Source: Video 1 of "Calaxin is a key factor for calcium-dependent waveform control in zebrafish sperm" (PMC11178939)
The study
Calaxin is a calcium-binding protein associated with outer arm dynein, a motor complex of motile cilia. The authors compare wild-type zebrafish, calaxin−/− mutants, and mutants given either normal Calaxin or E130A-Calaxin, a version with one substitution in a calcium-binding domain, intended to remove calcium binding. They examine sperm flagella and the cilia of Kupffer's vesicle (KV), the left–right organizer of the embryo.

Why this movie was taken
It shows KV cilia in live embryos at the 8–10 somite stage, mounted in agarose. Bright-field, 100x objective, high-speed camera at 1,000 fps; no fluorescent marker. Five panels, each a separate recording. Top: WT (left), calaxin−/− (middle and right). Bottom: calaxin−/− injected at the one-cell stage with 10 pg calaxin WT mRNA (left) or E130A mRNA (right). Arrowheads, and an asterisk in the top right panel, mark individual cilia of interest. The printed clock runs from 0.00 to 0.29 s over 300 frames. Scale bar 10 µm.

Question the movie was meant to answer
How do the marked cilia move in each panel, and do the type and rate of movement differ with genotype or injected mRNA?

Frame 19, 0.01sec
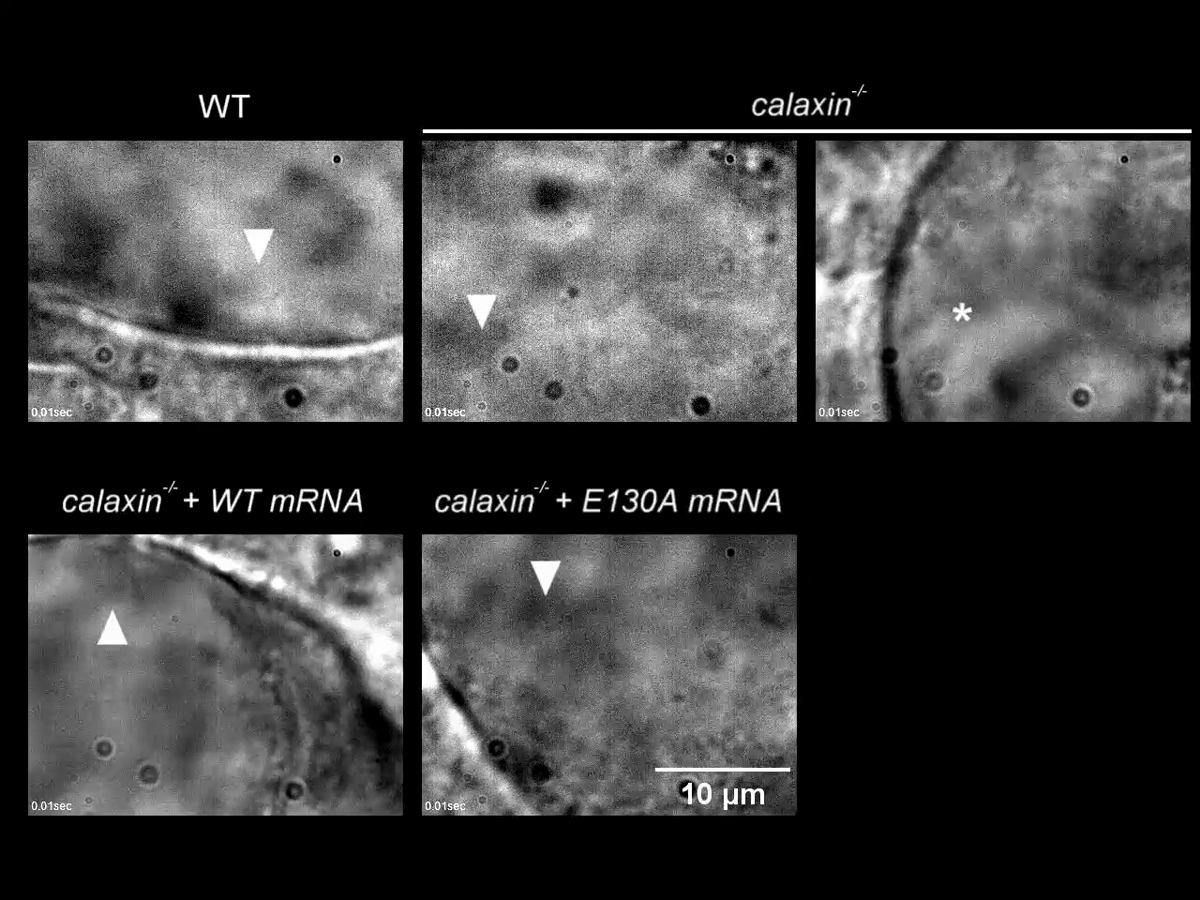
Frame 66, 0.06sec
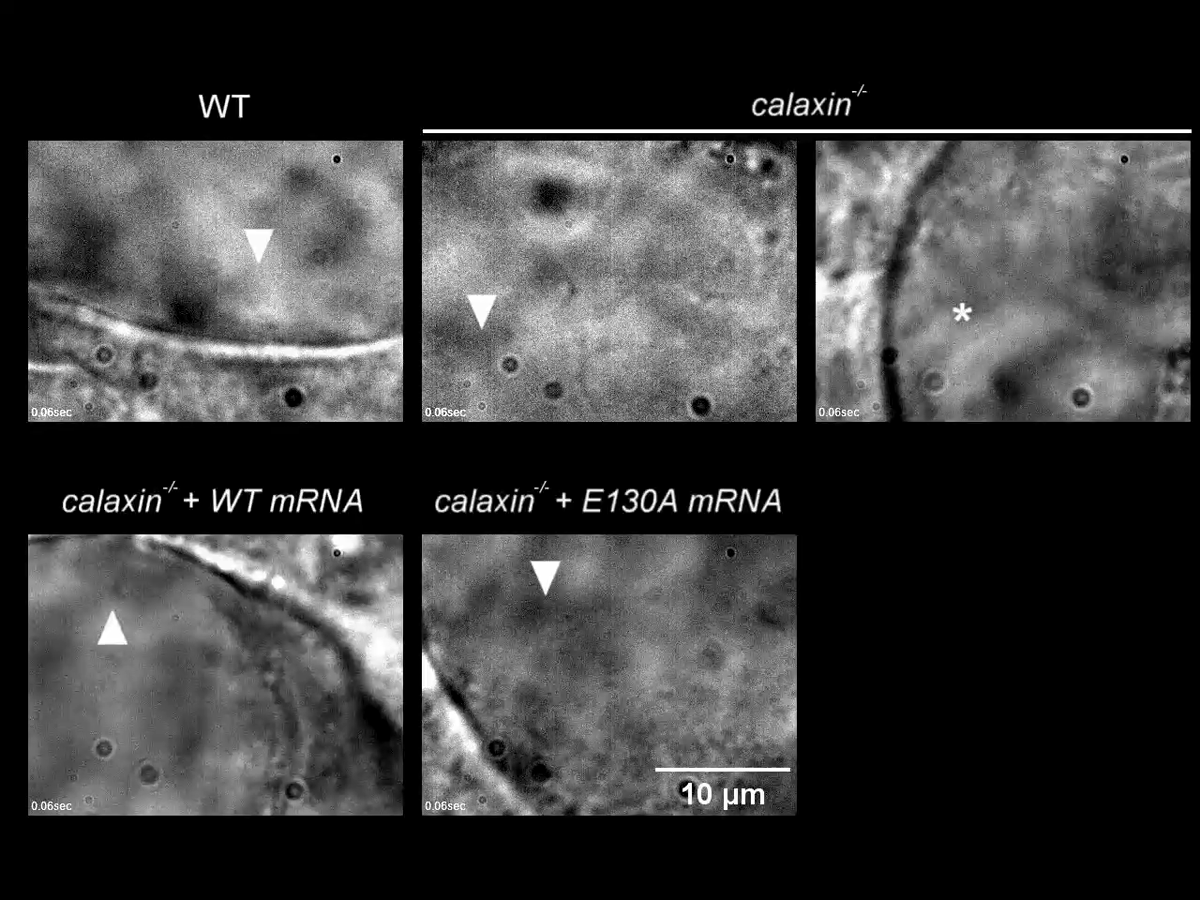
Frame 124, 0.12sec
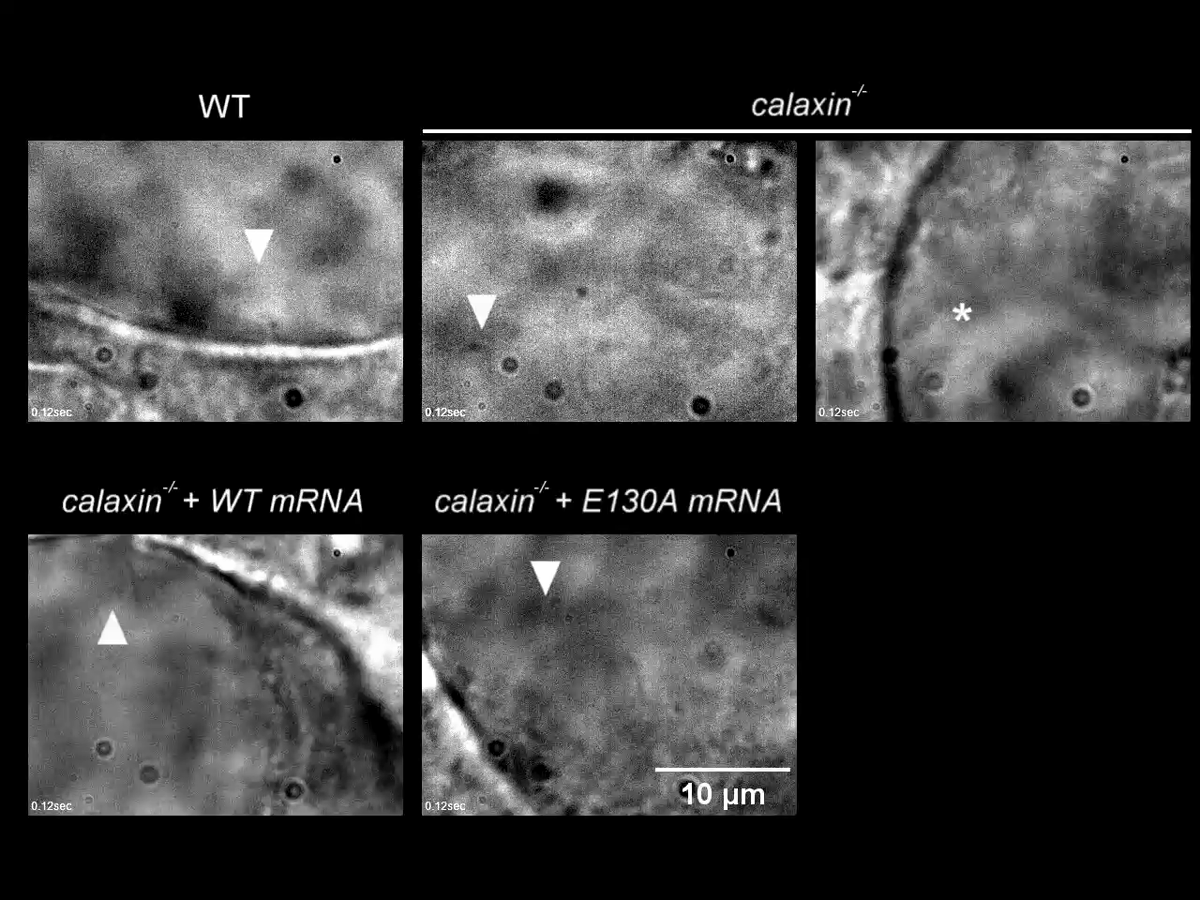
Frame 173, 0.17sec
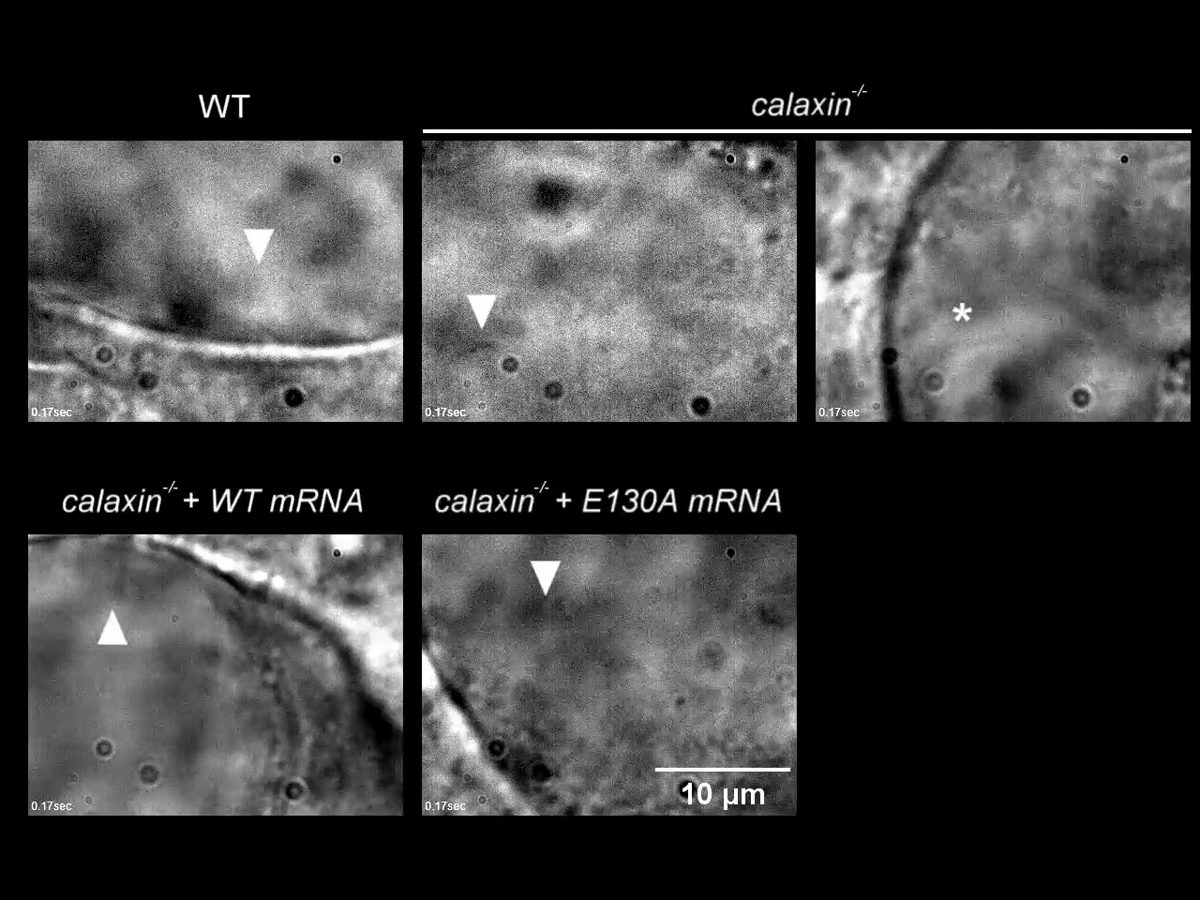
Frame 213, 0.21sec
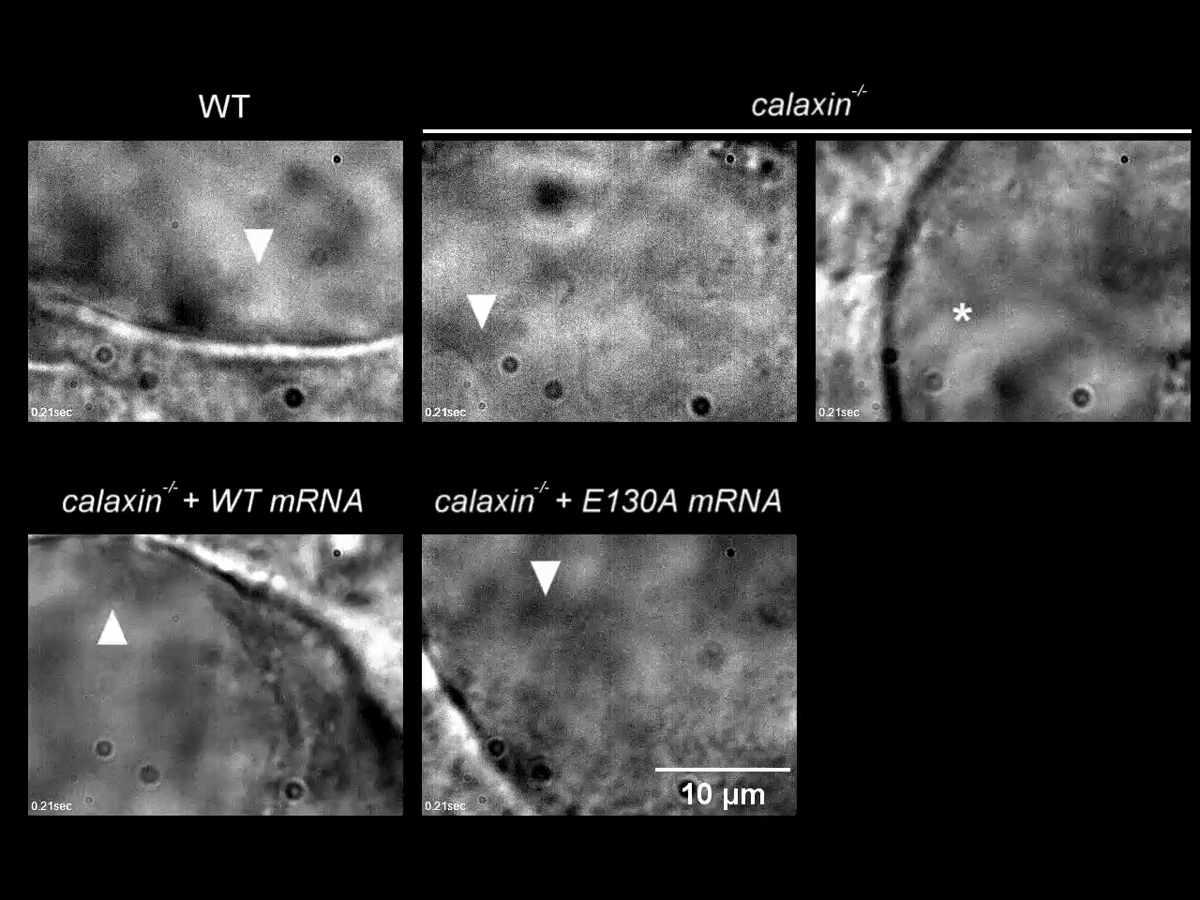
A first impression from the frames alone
The orbit fails but the beat clock appears to keep phase. Seen in the kymograph: regular streaks begin near frames 15, 67, 94, 119, 144, 191, 214, 236, 262 and 286. The gaps that contain the wide turns (15 to 67 and 144 to 191) are about 52 and 47 ms, close to two ordinary turns each, so the cilium rejoins its normal path nearly on schedule. Inference: without Calaxin, control of bend amplitude or plane may be disturbed separately from the oscillator that sets the rate. The asterisked cilium looks different because its timing itself is lost, so the mutant may have two kinds of defect.

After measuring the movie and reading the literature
A mutant cilium briefly retraces its turn backwards
In a zebrafish embryo lacking Calaxin, one cilium that mostly turns steadily was twice seen (in 0.3 s) to sweep back the way it came and then resume, losing about one full turn each time, so its near on-time return does not show that its turning kept phase.

Cilia of Kupffer's vesicle normally sweep round a cone, and their direction of turning drives the flow that sets left and right. The first reader noticed that an unmarked cilium in the middle calaxin-/- panel makes two odd wide movements yet returns near schedule, and suggested that its beat clock survives while its orbit fails.

Three limits come first: there is no 3D tracking, so a tilting orbit is not excluded; outer arm dynein was not imaged in these cilia; and the claim rests on one cilium and two events.

Both gaps are real, and the cilium is visible throughout. Ordinary turns last about 24.6 ms; the gaps last 52 and 47 by the reader's times, or 50-56 and 45-49 by tracked landmarks.

The gaps do not hold two normal turns. The cilium overshoots to the lower left, sweeps back against its usual direction, stops and resumes. In 2 of 2 events the signed area rate reverses, path winding is about one turn against two in ordinary stretches, and the images fit a normal-turn template better in reverse. This meets the reader's refutation test, a missing turn. Single-axis phase hides it. A general bending rhythm may survive, but two events cannot establish it.

Some results are weaker. The enclosed area is clearly reversed in event 1 only and near zero in event 2. Reverse template fits are modest, and reverse also wins narrowly just before both events. In a tracker-free mirror test, peaks fall on the turning points, but the fraction of mirrored frames in this cilium, 1.4%, is within the control range.

For controls, the marked mutant cilium in the same recording never reverses, nor do 4 of 6 wild-type or rescue cilia; of the other two, one has a single 7-frame flag and one is a faint cilium that the tracker probably misreads. In the mirror test 5 of 7 mutant cilia, including the asterisked one, exceed every control. The asterisked cilium may therefore show a commoner version of the same failure, but a continuum is not demonstrated.

The source paper classes calaxin-/- cilia as regular or irregular, plots their slower beat in Fig 2, and in review attributes irregular motion to reduced outer arm dynein and incomplete bend propagation. The nearest paper, Sasaki 2019, reports irregular cycles and less bending in the fish mutant and planar paths in mouse nodal cilia. What is left is a measured brief reversal within an otherwise regular cilium; my searches on rotation direction returned little. The practical point is that a fixed-line kymograph can overstate how much a mutant cilium turns.

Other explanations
1. Orbit phase is kept and only radius or plane changes (the reader's reading). FOR: event 2 takes 45-49 ms, close to two beats; oscillation along each image axis continues. AGAINST: net winding is about one turn or less in 2 of 2 events; template order reverses. Two near-integer returns have probability about 0.06 by chance with random phase, and event 1 is about 7 ms long by two landmarks. As stated 0.07; a weaker form, a scalar beat rhythm surviving while turning order fails, 0.35 (compatible with the best explanation).
2. The orbit tilts through edge-on, so projection flips apparent handedness. FOR: the event 1 path is nearly flat and event 2 encloses almost no area. AGAINST: whole-image shape, not only the centroid, is retraced. Not excluded, 0.3.
3. Tracking error or overlap. FOR: the same tracker flags one faint E130A cilium in 28% of frames, and position winding steps back by about half a cycle once in the WT and, under one weighting, in one E130A cilium. AGAINST: this cilium has the highest contrast of those tracked (6.9), the marked cilium is separately visible, two weightings agree. 0.04.
4. Contact with a drifting dark body. FOR: the wide sweep points towards it; in event 2 the gap is only about 20-25 px. AGAINST: about 45 px in event 1, and later beats show no event although the body has moved nearer. 0.06.
5. Hydrodynamic forcing by the marked cilium. FOR: relative phase drifts, then is nearly steady. AGAINST: event 2 falls in the steady stretch. 0.08.
6. A second kind of defect in the asterisked cilium. AGAINST: its record contains many mirror points (25% of frames), so a commoner version of one failure is simpler. FOR: the finding's own cilium does not exceed controls in that test, so a continuum is not demonstrated. 0.3.

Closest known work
Nearest: PMC6586612 (Sasaki 2019; passages read; its figures and movies not seen). Same zebrafish gene knocked out: many KV cilia beat with an irregular cycle, with abnormal helical movement and less bending; mouse nodal cilia lacking calaxin move irregularly, often in planar trajectories. What is left as new: brief reversal, measured as lost net turns, inside one otherwise regular KV cilium. Its movies could already show this.
PMC10139691 (passages read): calaxin mutation gives slower or irregular KV motion, armc4 also immotile cilia; sorted by kymograph class. No direction analysis found.
PMC6008050 (passages read): rotating, irregular and immotile classes in dynein-assembly mutants. No reversal found.
PMC3973360 (passages read): Chlamydomonas phase slips with a transient change of beat mode, not a reversal of rotation.
PMC7616081 (search abstract only): flagellar beat noise and recovery.
PMC5589754 (search abstract only): calaxin knockdown and uncoordinated sea urchin monocilia.

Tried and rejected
Hilbert phase of x or y alone gave advances of 1.8-2.0 turns across both events; one-axis phase cannot see a change of direction, so signed winding replaced it.
Spectral peaks (41 Hz neighbour, 43 Hz marked) and recurrence lags (24 and 23 frames) say nothing about direction.
Synchrony with the marked cilium: no consistent slip at the events.
Drifting body as obstacle: location does not fit event 1.
Centroid reversal fractions for faint cilia are weak evidence: one E130A cilium is flagged 28% although its images recur every 16 frames; the mirror test gives it 0.7%.
The mirror test is itself imperfect: rescue cilia reach 3.9%, and it does not separate the finding's own cilium from controls by fraction.
Not run: a two-turn-window winding null in every control cilium. Whole-movie winding serves instead and is close to the number of periods in 5 of 6 WT or rescue cilia.

